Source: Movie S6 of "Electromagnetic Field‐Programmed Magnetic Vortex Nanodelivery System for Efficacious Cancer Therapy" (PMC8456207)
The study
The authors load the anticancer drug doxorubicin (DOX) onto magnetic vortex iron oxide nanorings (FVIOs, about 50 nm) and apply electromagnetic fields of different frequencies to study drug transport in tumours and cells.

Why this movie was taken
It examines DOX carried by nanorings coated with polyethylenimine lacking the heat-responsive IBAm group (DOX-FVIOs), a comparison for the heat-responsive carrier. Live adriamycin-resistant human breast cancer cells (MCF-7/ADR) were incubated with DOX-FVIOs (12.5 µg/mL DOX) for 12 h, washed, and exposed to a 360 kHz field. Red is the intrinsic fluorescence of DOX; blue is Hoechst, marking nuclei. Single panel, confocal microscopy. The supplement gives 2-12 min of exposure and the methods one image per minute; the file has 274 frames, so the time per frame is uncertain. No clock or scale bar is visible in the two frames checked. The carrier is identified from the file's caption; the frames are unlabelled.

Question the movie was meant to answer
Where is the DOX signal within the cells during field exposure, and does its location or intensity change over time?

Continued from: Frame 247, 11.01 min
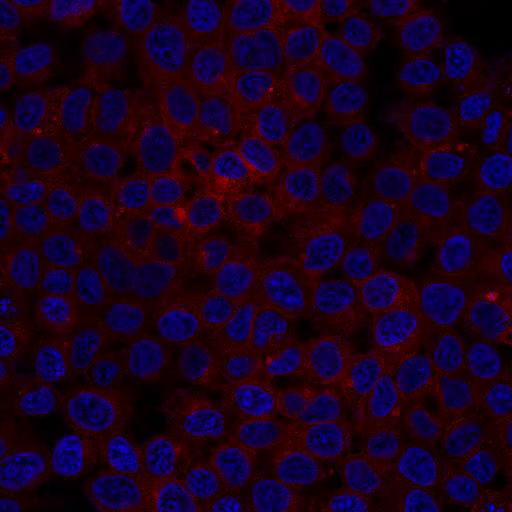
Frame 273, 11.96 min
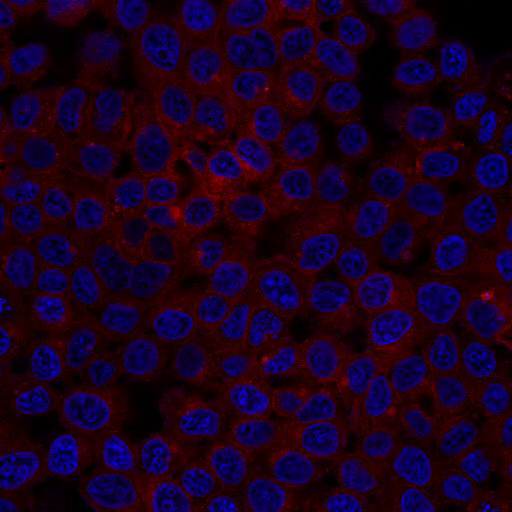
Doxorubicin ends this interval outside most nuclei but more widely spread than at the start: diffuse signal fills the cytoplasm at about twice its first level, while margins and juxtanuclear stores remain. Nuclear drug has risen only in step with the cytoplasm, staying near three-tenths of it, as out-of-focus haze over nuclei would. The slice dips low, climbs, then settles near its starting depth. One large nucleus fades in the low slice and regains clear Hoechst one step later, so that raised nucleus probably sits on drug-bearing cytoplasm. The indented nucleus keeps drug in its notch and does not fragment. Chromosome clusters remain unseparated where visible, at one edge and the lower corner.

Much drug probably still sits on nanorings at the membrane and in endolysosomes, whose contrast has not fallen. The haze could be drug freed slowly into the cytosol. Hoechst also brightened late; Hoechst 33342 and the related drug daunorubicin are both P-glycoprotein substrates [PMC3871618], so weakening efflux or continued uptake could raise both dyes, as could imaging drift. Quenching could hide some drug bound to DNA, and without a temperature reading the movie cannot show how strongly the field heated the carrier.

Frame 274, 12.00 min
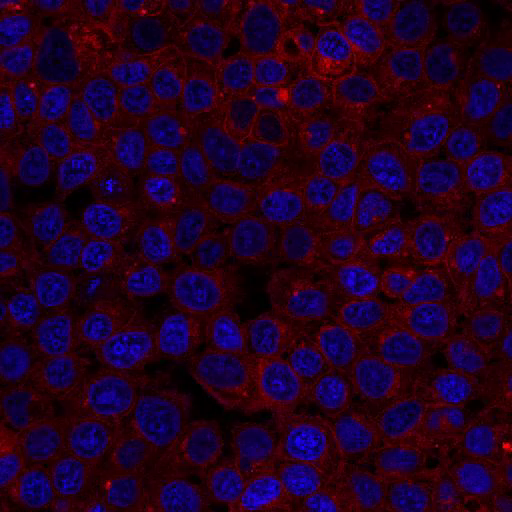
Doxorubicin is still outside the nuclei in this last view, in cells that can be compared with the first one. The whole layer is displaced at once with its neighbour relationships intact, so the sample or field moved; the cells did not migrate. The move returns the field close to where it began, adding only a narrow strip of unseen cells below. Shared cells show drug about a fifth brighter than one step earlier, in nuclei as well as cytoplasm, too abrupt for the slow rise and more likely a change in imaging or slice.

The heavily loaded cell reappears still full of speckles, so its store has not emptied. Both early mitotic cells return: one chromosome set is a small ragged star, the other a short wedge, still unseparated. The indented nucleus encloses its drug spot, as expected from a slice through its fold. Cells bordering the open gap still carry drug along their free edge, with puncta just inside, as they did at the start, but now their cytoplasm is also filled.

Over the labelled exposure, the movie therefore shows drug kept mainly out of nuclei while it spreads or brightens in the cytoplasm.

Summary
Doxorubicin acts mainly in the nucleus, and MCF-7/ADR cells typically resist it by pumping free drug out through P-glycoprotein. Polyethylenimine-coated nanorings probably enter by endocytosis, and carrier-bound drug would escape the pump. At 2.00 min, after 12 h of loading, drug marks cell margins, cytoplasmic puncta and juxtanuclear patches, while most nuclei show mainly Hoechst. Nuclei stay mainly Hoechst at 3.50, 8.74 and 12.00 min, but the cytoplasm does not stay the same: its diffuse drug signal climbs slowly from about 3 min and roughly doubles by 11.96 min, while margins and puncta keep their contrast above it.

The focal plane repeatedly crosses the cell layer. In low slices Hoechst fades while drug largely remains, because the plane lies in cytoplasm beneath the nuclei; only near one edge, most clearly between 5.59 and 5.63 min, do both dyes fade and return. Nuclei that look drug-filled in one slice clear in another, so drug-bearing cytoplasm probably lies above, below or folded into them. Mitotic cells show no chromosome separation. Label times are uncertain.

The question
Location: doxorubicin stays mainly outside nuclei, at cell margins, throughout the cytoplasm and in juxtanuclear stores. In well-focused nuclei its signal is about three-tenths of that around them both at 2.00 and at 11.96 min. In the paper's companion movie of the heat-responsive carrier, the nuclear to perinuclear ratio rises from about 0.5 to 1.8, so entry on that scale would have been seen here.

Intensity: it does change. Perinuclear drug rises by about 70% by 6.91 min and twofold by 11.96 min. In the same cells at similar depth, from 4.67 to 11.96 min, it rises about 45%, with dim cytoplasm gaining most and the brightest structures about a fifth. Nuclear Hoechst is nearly level until about 6 min and then climbs by about half, so brightness drift common to both dyes cannot explain the early rise but may add to the late one. The last view jumps brighter in one step and should not be used for the trend. Slow release into cytosol, continued uptake, weakened efflux and imaging drift all remain possible. Faint nuclear drug rises only in proportion to the cytoplasm, and weak or quenched drug could be missed. Without a no-field control or temperature reading, the field's effect cannot be isolated.

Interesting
1. Diffuse cytoplasmic drug roughly doubles without visible loss from margins or puncta. Confidence in the rise is good, but its cause is open. Fixed-gain imaging with and without field, with labelled nanorings and a P-glycoprotein inhibitor, would separate release, uptake and efflux.

2. Two rounded cells keep condensed, unseparated chromosomes in the views where they appear, from 2.00 to 12.00 min, and a third condensed cluster enters at a corner by 9.2 min. This could be normal prometaphase or a spindle-checkpoint delay; confidence in delay is low because the labelled time is short. Hours-long imaging with labelled histone and tubulin, with and without carrier or field, would test it.

3. Neighbouring cells differ greatly in drug load: one carries a bright shell of speckles at 2.00 and 3.50 min and is still speckled at 12.00 min. The unevenness is clear, but its cause is not; differences in uptake, efflux or cell damage could explain it. Labelled nanorings, P-glycoprotein staining, a pump inhibitor and a viability dye would separate these.

4. A compact body beside one nucleus carries both Hoechst and drug at 2.00 and 3.50 min. It could be a micronucleus, an engulfed apoptotic fragment or a vesicle trapping both dyes; confidence in any one is low. Lamin, LAMP1 and cleaved-caspase staining, with spectral unmixing, would distinguish them.

